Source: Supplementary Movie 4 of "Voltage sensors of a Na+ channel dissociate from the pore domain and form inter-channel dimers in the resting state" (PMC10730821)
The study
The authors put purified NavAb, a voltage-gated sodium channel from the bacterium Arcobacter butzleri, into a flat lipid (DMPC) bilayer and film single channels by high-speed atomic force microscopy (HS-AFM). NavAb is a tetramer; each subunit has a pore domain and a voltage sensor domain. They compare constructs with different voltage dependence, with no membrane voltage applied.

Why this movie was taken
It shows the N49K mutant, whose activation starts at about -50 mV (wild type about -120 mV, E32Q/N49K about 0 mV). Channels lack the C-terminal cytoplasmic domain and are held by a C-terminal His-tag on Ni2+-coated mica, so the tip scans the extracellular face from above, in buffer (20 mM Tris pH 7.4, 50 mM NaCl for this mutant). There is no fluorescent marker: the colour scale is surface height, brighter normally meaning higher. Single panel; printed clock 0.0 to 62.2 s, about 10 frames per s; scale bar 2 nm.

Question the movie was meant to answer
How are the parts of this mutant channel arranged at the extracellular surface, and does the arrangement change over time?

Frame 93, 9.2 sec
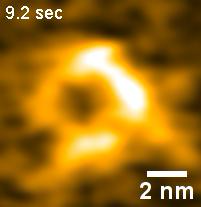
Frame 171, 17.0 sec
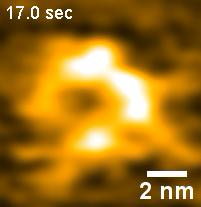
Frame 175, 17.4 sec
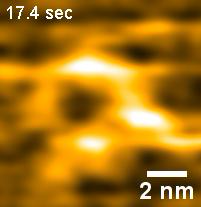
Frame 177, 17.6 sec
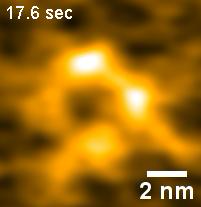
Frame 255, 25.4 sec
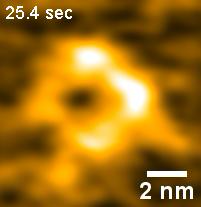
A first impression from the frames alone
One probable voltage-sensor arm is lost in a single step and stays away, while the other two arms remain. Seen: until about 9 s this subunit repeatedly sends out an arm (0.0, 3.6, 5.2 s), its tip roughly 4 nm from the pore centre at 5.2 s. By 9.2 s the place is at or below membrane level. It stays empty in the sampled frames to 62.2 s, except in the streaked frame at 30.0 s. The other two arms keep returning. Known: the background gives N49K activation from about -50 mV, so at 0 mV its sensors should be activated and were expected to pack on the pore. Inference: one sensor may undock or repack independently in a channel that should hold all its sensors in the activated state. A spontaneous one-of-four event would be a rarely seen intermediate between packed and sensor-free layouts.

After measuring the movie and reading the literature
Channel loses one sensor arm, pore neighbours rise
In the one mutant sodium channel filmed here, one of three visible arms thought to be voltage sensors vanished within 0.2 seconds and was not clearly seen again for 53 seconds, and at that same moment the two neighbouring parts of the pore became brighter and joined; the cause, including damage by the scanning tip, is untested.

This is one event in one molecule, and the tests that would give its cause (raw trace and retrace, force and scan-angle series, crosslinking, counts in other N49K channels) cannot be run on the supplied movies.

What is seen is clear. From 0 to 9.0 s the upper-right arm stands above its surroundings in 45 of 46 kept frames. Between 9.0 and 9.2 s it drops to or slightly below membrane level and is scored in only 2 of the next 266 frames, both streaked. It was nearly continuous before, with brief dips, rather than repeatedly sent out.

The note missed a second change. At the same change point the two pore particles beside the lost arm brighten by about 140 units and the groove between them fills into a ridge that lasts to the end. The bottom and left pore particles and the other two visible arms show no significant step.

A tip or feedback change fits poorly: left and right pore particles share scan rows but only the right changes, and position, sharpness and retained-arm width hold. In wild type the clear step at 33.6 s is channel-wide and all four arms persist.

Some measurements go the other way. The pore hole, a far-right bump and a right-hand background box rise a little at the step. A ridge flashed at 0.6 s while the arm was present. Arm and pore brightness were positively correlated before the step, opposite to the step itself. Gained brightness is about twice the lost. The boxes were chosen after seeing the averages.

I read it as one rearrangement centred on a sensor-pore interface. That the arm is a voltage sensor is the authors' assignment. Whether it left, sank or repacked, whether it caused the pore change, and whether the tip triggered it are untested; the authors say harder scanning destroys samples. The first reader's independent undocking is therefore partly supported: one arm goes and two stay, but pore neighbours change too.

The paper partly has this. It names this arm and infers intermittent binding; I find no clean return in 266 frames, though a slow one is not excluded. Its Fig. 3e trace for a channel of this layout ends near 11-12 s, 2-3 s later than my step, without comment. Fig. 2e shows the ridge, and Fig. 2f,g average across the step. I found no mention of the coupled pore rise. Subunit asymmetry in single channels is known for CorA. What is left as new is small: for this arm, one lasting switch tied in time to a local pore change. Counting both in the authors' other N49K channels would decide whether it is more than one accident.

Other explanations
Alternatives: (1) Tip or feedback change, about 0.12. For: suddenness, permanence, the smaller rises in the pore hole and right background. Against: unchanged features in the same rows, unchanged sharpness, arm width and registration. The wild-type step at 33.6 s, with 98% of ring pixels up, shows what a channel-wide change looks like, but its cause is unknown and one wild-type arm fits best at 30.3 s, so it is not a proven instrument control. (2) Debris or a fragment settling on the top-right pore ridge, about 0.1. For: gain exceeds loss (619,600 against 283,200 non-linear units). Against: needs coincidence with arm loss. (3) Reversible intermittent binding, the paper's reading, about 0.08 as the account of the long absence. For: brief dips before 9 s, the authors' own dotted circle at 2.5 s, and the blue trace of Fig. 3e running to about 11-12 s with gaps. Against: 0 clean returns in 266 frames. A rare, slow return beyond 53 s is not excluded. (4) Splice: very unlikely; registration within 0.01 nm, clock continuous in the frames viewed. Trigger, within the best reading: tip-induced damage, perhaps 0.4; permanence fits and the authors say faster or larger scans destroy samples.

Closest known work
PMC10730821 (source, opened): the nearest. Same arm, partly visible, weak VSD-PD association in N49K, all VSDs away in E32Q/N49K; its Fig. 3e trace ends. Left as new: for this one arm, a single lasting switch, and the simultaneous rise of the two pore particles beside it. It also cites an MD study of a Kv channel whose VSDs leave the pore on closing (known here only through this paper). PMC6927688 (CorA HS-AFM, opened): single homo-oligomeric channels become asymmetric, individual subunits move and rise; different channel, ligand driven, intracellular face. PMC9986516 (NavAb voltage sensor, three states; abstract opening only): within-sensor conformations, not detachment. PMC6162275 (SthK HS-AFM; abstract only). Searches 24-26 and 33-35 (titles and abstracts only) returned no one-of-four VSD loss with neighbouring pore rise.

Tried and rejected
Whole-field gain change (four features and a row margin flat, though pore hole and right background rise a little). Drift or splice (registration within 0.01 nm). Gradual fading (falls between adjacent kept frames; no strong later step, post-only R2 at most 0.05). Frequent rebinding (2/266, both streaked). Same step in wild type (0 of 4 arms). Far-right bump as the relocated lost sensor: Fig. 2h and Supp. Fig. 3 assign that place to S3-S4 of the neighbouring right-hand VSD, so unsupported. Conservation of brightness: gain exceeds loss about twofold in non-linear, clipped units, so it does not support simple relocation.

